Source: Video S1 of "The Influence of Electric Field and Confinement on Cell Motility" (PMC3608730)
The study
The authors built a small microfluidic chip with built-in silver/silver chloride electrodes and used it to film NIH 3T3 mouse fibroblasts with or without a dc electric field (2.2 or 5.5 V/cm), either on an open surface (channel 1000 µm wide, 80 µm high, called 2D) or inside narrow 20 µm channels. They traced the paths of single cells and measured their movement and orientation.

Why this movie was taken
It is the no-field, unconfined (2D) condition, the control for the movies with a field or with confinement. Wild-type cell line, no drug and no fluorescent marker; the channel surfaces were coated with fibronectin before seeding. Single panel, phase contrast, 10X objective, in a live-cell chamber at 37 °C and 5% CO2. The methods give one image every 5 min for three hours, which fits the 37 frames; no clock is printed. The label in the frames reads "No Field". Scale bar 100 µm.

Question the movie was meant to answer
What shape do isolated 3T3 cells have, and how do they move and orient, when no electric field is applied and they are not confined?

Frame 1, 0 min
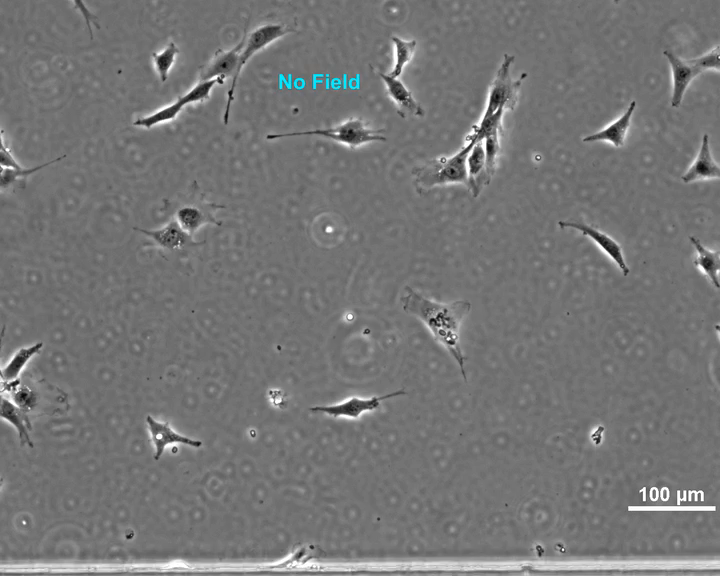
These NIH 3T3 fibroblasts are attached to fibronectin, which their integrins bind and link to the actin cytoskeleton. In fibroblasts generally, Arp2/3-driven actin polymerisation pushes out a thin lamellipodium, new adhesions anchor it, and myosin II contraction pulls the cell body forward and eventually frees the tail. Rac at the front and Rho toward the rear help keep that polarity. One side wall of the wide channel is in view, with a cell clinging to it, but the isolated cells lie roughly 100 µm or more away. With no electric field, nothing imposed should favour a direction for them, so this control asks what shape and heading the cells choose for themselves.

The cells are already well spread and mostly polarised, but their axes point many ways. Some are spindles with long, thin processes, others are three-cornered, held out at several tips where adhesions probably resist contraction. The large cell below the central cluster has a broad, thin sheet opposite a tapering tail, the layout of a migrating fibroblast, and its many vesicles or vacuoles may reflect active uptake or stress. Several cells touch in chains and clusters, where contact could bias their movement, so the isolated cells are the cleaner test. One frame shows polarity but not motion: a long process could be a leading protrusion or a tail not yet retracted.

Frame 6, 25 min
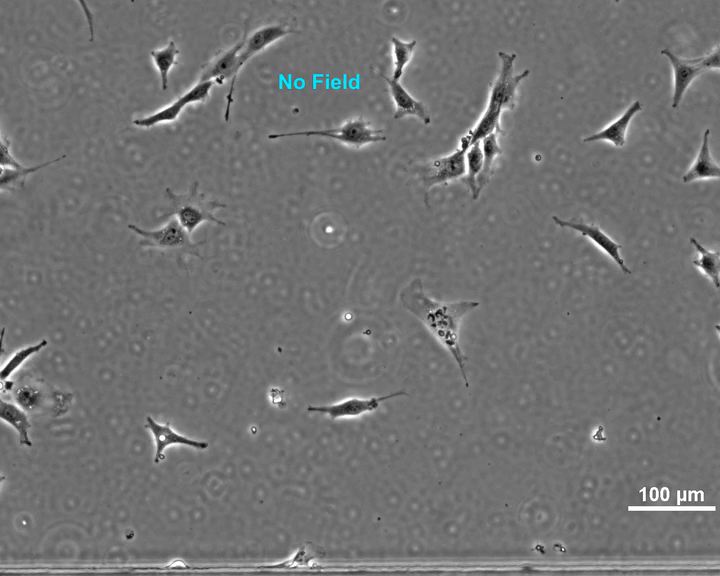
Over these 25 minutes the fibroblasts mostly reshape their edges and travel little: protrusions advance or withdraw by roughly 5 to 10 µm, while most cell bodies stay nearly in place. New actin growth and adhesion at the tips are probably outpacing release elsewhere. The curved spindle on the right is the exception. It lengthens at both ends, but its upper tip gains about 10 µm against roughly 4 µm below, and its thick body slides some 9 µm the same way, which hints at a front. The three-cornered cell at lower left extends one long arm by about 8 µm and keeps its other corners, so its front is less certain.

The large vesicle-filled cell draws its broad edge into a concave arc between two corners, as expected when contraction pulls against anchored points. Its narrow end lengthens too, which weakens my earlier reading of it as a tail about to retract. At the left edge, a cell's wide lamella develops a dense, irregular rim from about 15 minutes, probably ruffling where membrane lifts off the fibronectin. In the central cluster, the lower-left cell pulls in part of its thin sheet. These changes point in different directions, with no shared heading so far.

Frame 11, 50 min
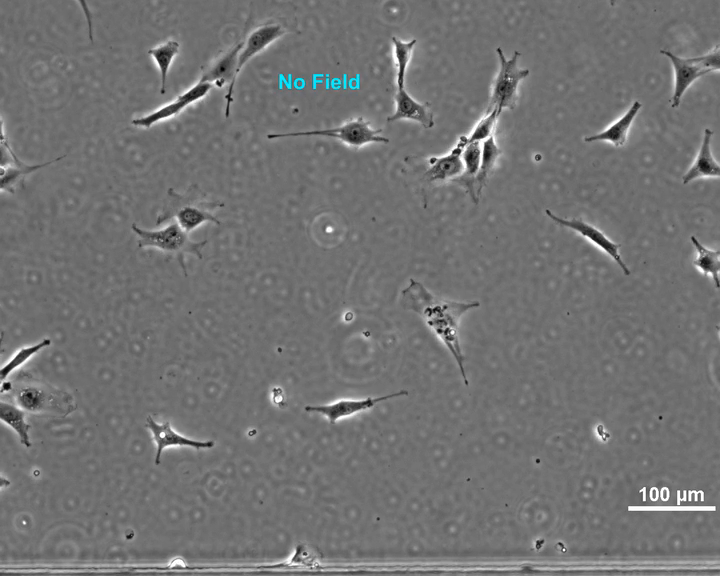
Touching fibroblasts are now drawing apart, while isolated ones remodel and begin to shift slowly. In the central cluster, the upper cell and the one below it narrow where they join, until by 50 min only thin strands bridge them. In the pair to its left, the upper cell's neck lengthens while the lower cell changes from an oblique spindle to a triangle with a broad edge facing away from the contact. Contact inhibition of locomotion, known in fibroblasts, could explain this, but so could ordinary contraction against a lingering attachment.

Among isolated cells, the curved spindle extends its upper tip by another 10 µm or so, its body follows by about 8 µm, and its lower tip barely shifts. The three-cornered cell's arm advances again by about 6 µm while its upper corner frays into fine threads, a hint that adhesion there is weakening. The spindle below the vesicle-filled cell also moves its body about 9 µm away from its thin tail. Such persistence suggests locally sustained actin assembly and adhesion, with the rear still held. At the left edge, the lamella's dense rim thins back toward a smooth sheet, although a fold still lines the margin. Headings remain unshared.

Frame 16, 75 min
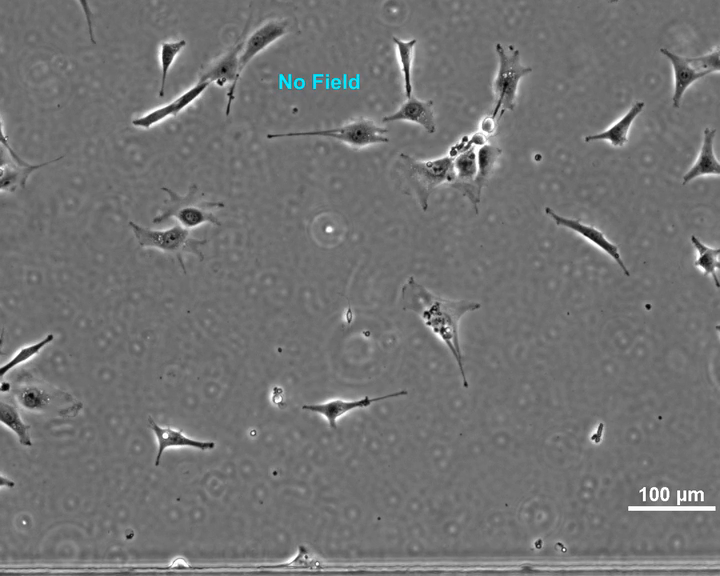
The cell wedged between the upper cell and the rest of the central cluster is probably dividing. It is a dark spindle at 50 min, contracts into a bright, phase-refractile ball by 55 to 60 min, and from 70 min shows two rounded bodies in line with its former long axis, clearly apart by 75 min. In mitosis, cells generally weaken their adhesions and stiffen the actomyosin cortex before cytokinesis. From 55 to 65 min dark bands lie across the ball, roughly transverse to the axis along which it then splits, as condensed chromosomes would. Without a DNA label they are not proof, and large blebs on a dying cell remain possible; respreading daughters would settle it. Thin strands still reach the upper cell, perhaps as retraction fibres. The narrowing I linked to contact inhibition may partly have been this cell beginning to round up.

Its lower-left neighbour refills a broad thin sheet between two outer corners, facing away from the cluster. The small three-cornered cell at upper left withdraws one corner and becomes a spindle. At the left edge, the wide lamella ruffles again, so its rim alternates between folding and smoothing. The tips of the curved spindle and of the lower-left cell's arm barely advance, so their earlier extension has slowed. There is still no common heading.

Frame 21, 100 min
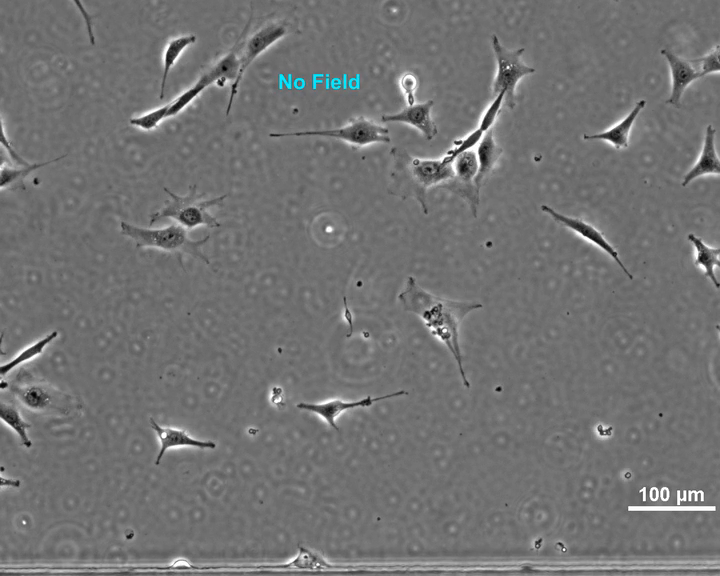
The two rounded bodies in the cluster are now respreading, which makes division the best reading and bleb-driven death unlikely. They start to elongate by about 85 min, and by 100 min they are two dark, slender spindles lying end to end along the mother's axis, with a narrow join that may still hold the midbody. In other cultured cells, daughters respread along retraction fibres that keep a memory of the mother's shape (PMC7614879), so this shared axis is probably inherited rather than a migratory choice. The upper neighbour meanwhile pushes a pointed arm about 10 µm away from them, and the lower-left neighbour spreads its thin sheet further outward.

A second cell, the spindle above the small triangular cell, withdraws its upper end and is a bright ball by 90 min. The ball then moves roughly 10 µm toward its remaining tether, probably drawn in by tension. It may be entering mitosis, but detachment or death would look similar so far. At upper left, the small spindle that lost a corner now shows a front and a rear: its broad tip advances about 12 µm and its body about 8 µm, while the thin tail stays put. The curved spindle's body also creeps on by about 8 µm, on a different heading.

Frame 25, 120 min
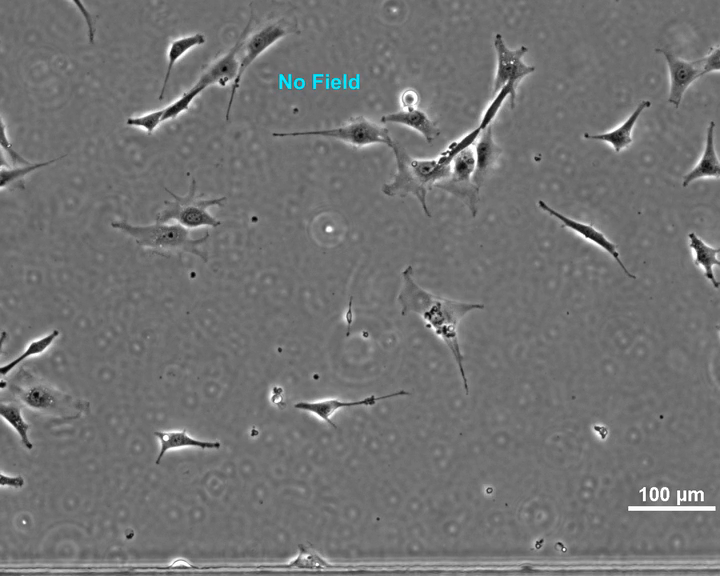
The lower-left cell of the cluster turns its broad sheet into a directed arm. One corner pushes on while the margin between the corners bows inward, and by 115 to 120 min the arm meets the horizontal spindle beside it. Actin-driven growth at that corner, with contraction between anchored points, probably explains the shape. Neither cell has visibly recoiled, so contact inhibition is untested here.

The rounded cell is drawn almost 20 µm onto the small triangular cell as its tether shortens, and that cell loses a corner. It is still a single bright ball about 30 min after rounding, with no cleavage, so mitosis and failing adhesion both remain open. The two daughters stay slender and joined end to end.

The three-cornered cell at lower left now withdraws its frayed upper corner by about 15 µm while its long arm edges forward, so release begins to catch up with extension. The upper-left spindle advances its front by a further 10 µm behind which the tail tip holds. The vesicle-filled cell instead lengthens at opposite ends, and headings remain unshared.

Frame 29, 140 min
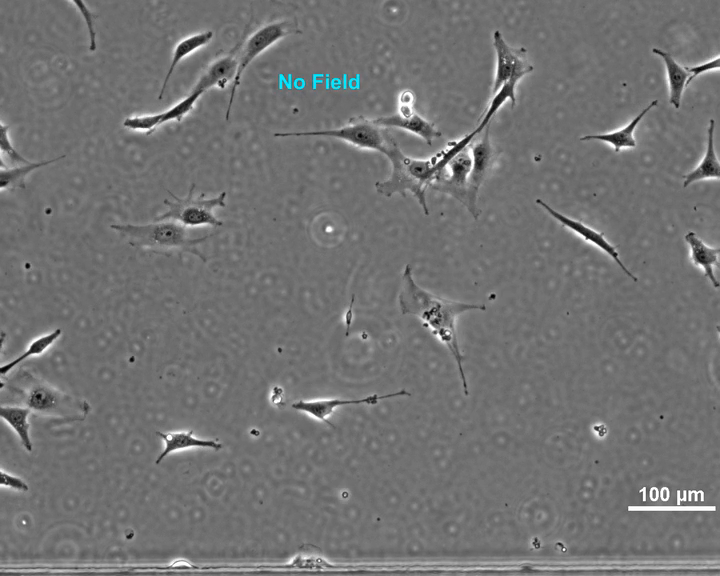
The rounded cell above the small triangular cell divides, which makes mitosis much likelier than failing adhesion alone. The ball elongates at 125 min, is pinched into two by 130 min, and stays a bright pair through 140 min, as expected when an actomyosin ring closes between separating chromosomes. Cleavage comes about 35 to 40 min after rounding; neither daughter has respread yet. The axis lies along the remaining tether, which may have helped orient the spindle.

The first pair of daughters begins to part: the upper one shifts roughly 10 µm away from its sister, yet a thin bridge persists, so abscission is unproven. The small triangular cell sends an arm to the horizontal spindle, without visible recoil so far. Near the right edge, at the top, two fibroblasts joined by a broad sheet begin to separate: between 130 and 140 min the sheet draws in to a few strands and the neighbour narrows to a thick arm.

At upper left, the isolated spindle advances its broad end and body about 10 µm while its tail tip stays anchored, a clearer front-to-rear polarity. The three-cornered cell at right instead extends opposite tips. Headings remain individual.

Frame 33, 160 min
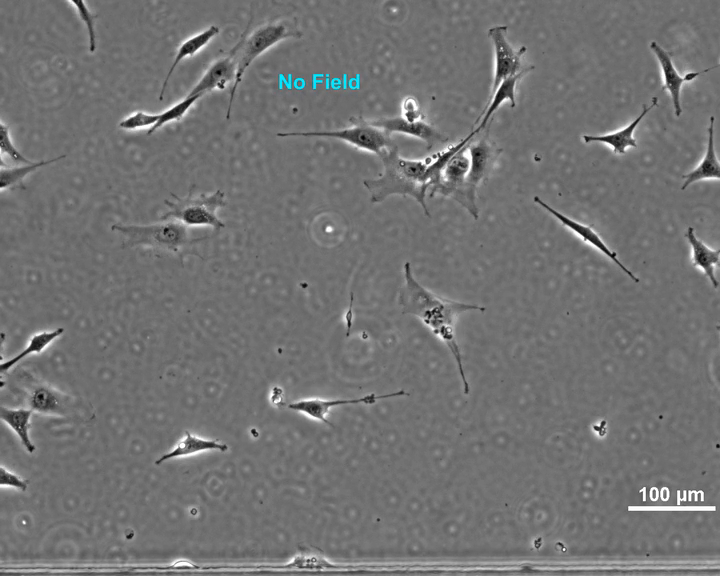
The two products of the division above the small triangular cell now behave differently. The lower one loses its bright rounded look by 145 min, about 15 min after cleavage, and becomes a dark, angular body that puts out a small side protrusion by 160 min, probably the start of flattening. The first daughters darkened after a similar delay. Its partner stays a bright ball as both are drawn several µm onto the triangular cell, so one daughter seems to be exiting mitosis normally while the other lags; damage to it cannot be excluded.

Near the right edge, at the top, the strands between the two separating fibroblasts part further. The neighbour's arm thins to a fine strand with a small bulb beside the contact by 160 min, probably as its cytoplasm drains back and leaves a retraction fibre. This fits contact inhibition better than any earlier contact here, but ordinary retraction cannot be excluded. The contacted cell meanwhile lengthens by 7 to 9 µm at both ends.

The three-cornered cell at lower left finishes withdrawing its upper corner by 145 to 150 min; its front and body then sit about 10 µm further along its long axis while the rear tip holds. The upper-left spindle advances similarly, again on its own heading.

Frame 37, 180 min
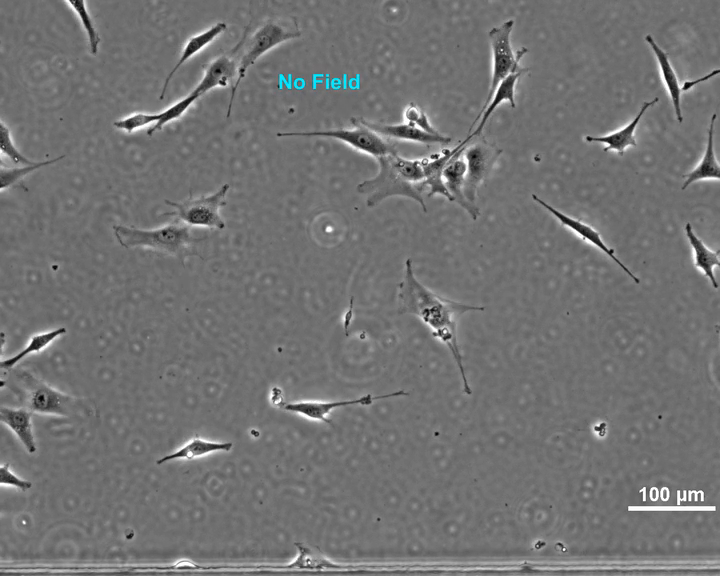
The darker product of the second division now respreads, which favours mitosis over death above the small triangular cell. From 165 min it shifts out beside the bright ball, and by 175 to 180 min it is a flattened, tapered body, while its partner stays rounded some 50 min after cleavage; that one's fate is open. A dark knob still links the ball to the triangular cell, which stretches into a spindle beneath them.

The neighbour's arm at upper right, which I read as draining after contact, stays a fine strand until 175 min and is thick again only at 180 min, with its tip beside the contacted cell. That single frame weakens contact inhibition as the explanation; extension and retraction may simply alternate. The contacted cell has narrowed into a spindle, lengthening at both ends.

The upper-left spindle advances its front roughly 10 µm more while its tail tip holds, and the cluster's lower-left cell pushes a corner the opposite way. Over three hours, unguided fibroblasts mostly remodel in place or creep along their own axes, with no shared heading visible by eye.

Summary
NIH 3T3 fibroblasts move by extending actin-rich protrusions, anchoring them to fibronectin, contracting and releasing the rear (known from other work). Here, extension often outran release. From 0 to 50 min most cells reshaped their edges, and the fastest isolated body, that of the curved spindle, shifted about 17 µm. Over three hours the upper-left spindle, the lower-left three-cornered cell and the spindle below the vesicle-filled cell moved their bodies roughly 35 to 45 µm. The last two kept a rear tip nearly fixed throughout; the upper-left spindle first grew its tail about 20 µm backward, then held it from about 100 min. The curved spindle did both: it grew at both ends, from about 100 to nearly 160 µm, mostly at its upper tip, and its body followed that tip by nearly 30 µm, almost all by 100 min.

Two cells probably divided. One, in the central cluster, rounded at 55 to 60 min with dark bands across it, split at about 70 min and respread by 100 min. The other, above the small triangular cell, rounded by 90 min and cleaved at 125 to 130 min; one product darkened from 145 min and flattened by 175 to 180 min. Touching cells separated, met and stayed together by turns, so contact inhibition was not established.

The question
The movie answers partly. Isolated cells are spindles or three-cornered, with thin processes, and several corners are lost by 180 min as cells become spindles. Body displacement ranges from about 10 to 45 µm in three hours among the isolated cells followed, with movers creeping along their own long axes. The lower-left cell and the lower spindle move in opposite directions along the channel, and the upper-left and curved spindles on two different diagonals, so I see no shared heading. In the study's 5.5 V/cm movie, by contrast, most cells turn their long axes across the field within an hour and several shift toward the cathode. Shape and individual polarity are clear here. Random orientation is not proven: isolated cells are few, some touch, and a weak bias needs more tracks and angle statistics.

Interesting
First, several cells advance with a fixed tail (upper-left spindle, 100 to 180 min; lower spindle throughout). Rear adhesion may limit speed. The pattern is clear, the cause a guess. In other fibroblast work, denser fibronectin made migration more persistent (PMC5473823), so vary its density here, image paxillin and measure traction.

Second, the two products of the second division differ: one darkens about 15 min after cleavage, a delay like that of the first pair, and later flattens, while its partner is still bright and round at 180 min. The second cell also stayed round for 35 to 40 min before cleavage, against about 15 min for the first. A slow mitosis, poor adhesion or damage could explain this. I am fairly sure of division, unsure of the round partner's fate; film longer with a chromatin marker and a death dye.

Third, a small round body left of the vesicle-filled cell at 0 min becomes a thin spindle about 45 µm long by 100 min, then stays put. It is far smaller than its neighbours, so it may be a spreading cell fragment without a nucleus, or a small late-attaching cell. The spreading is clear, its identity is not; stain for DNA and actin.

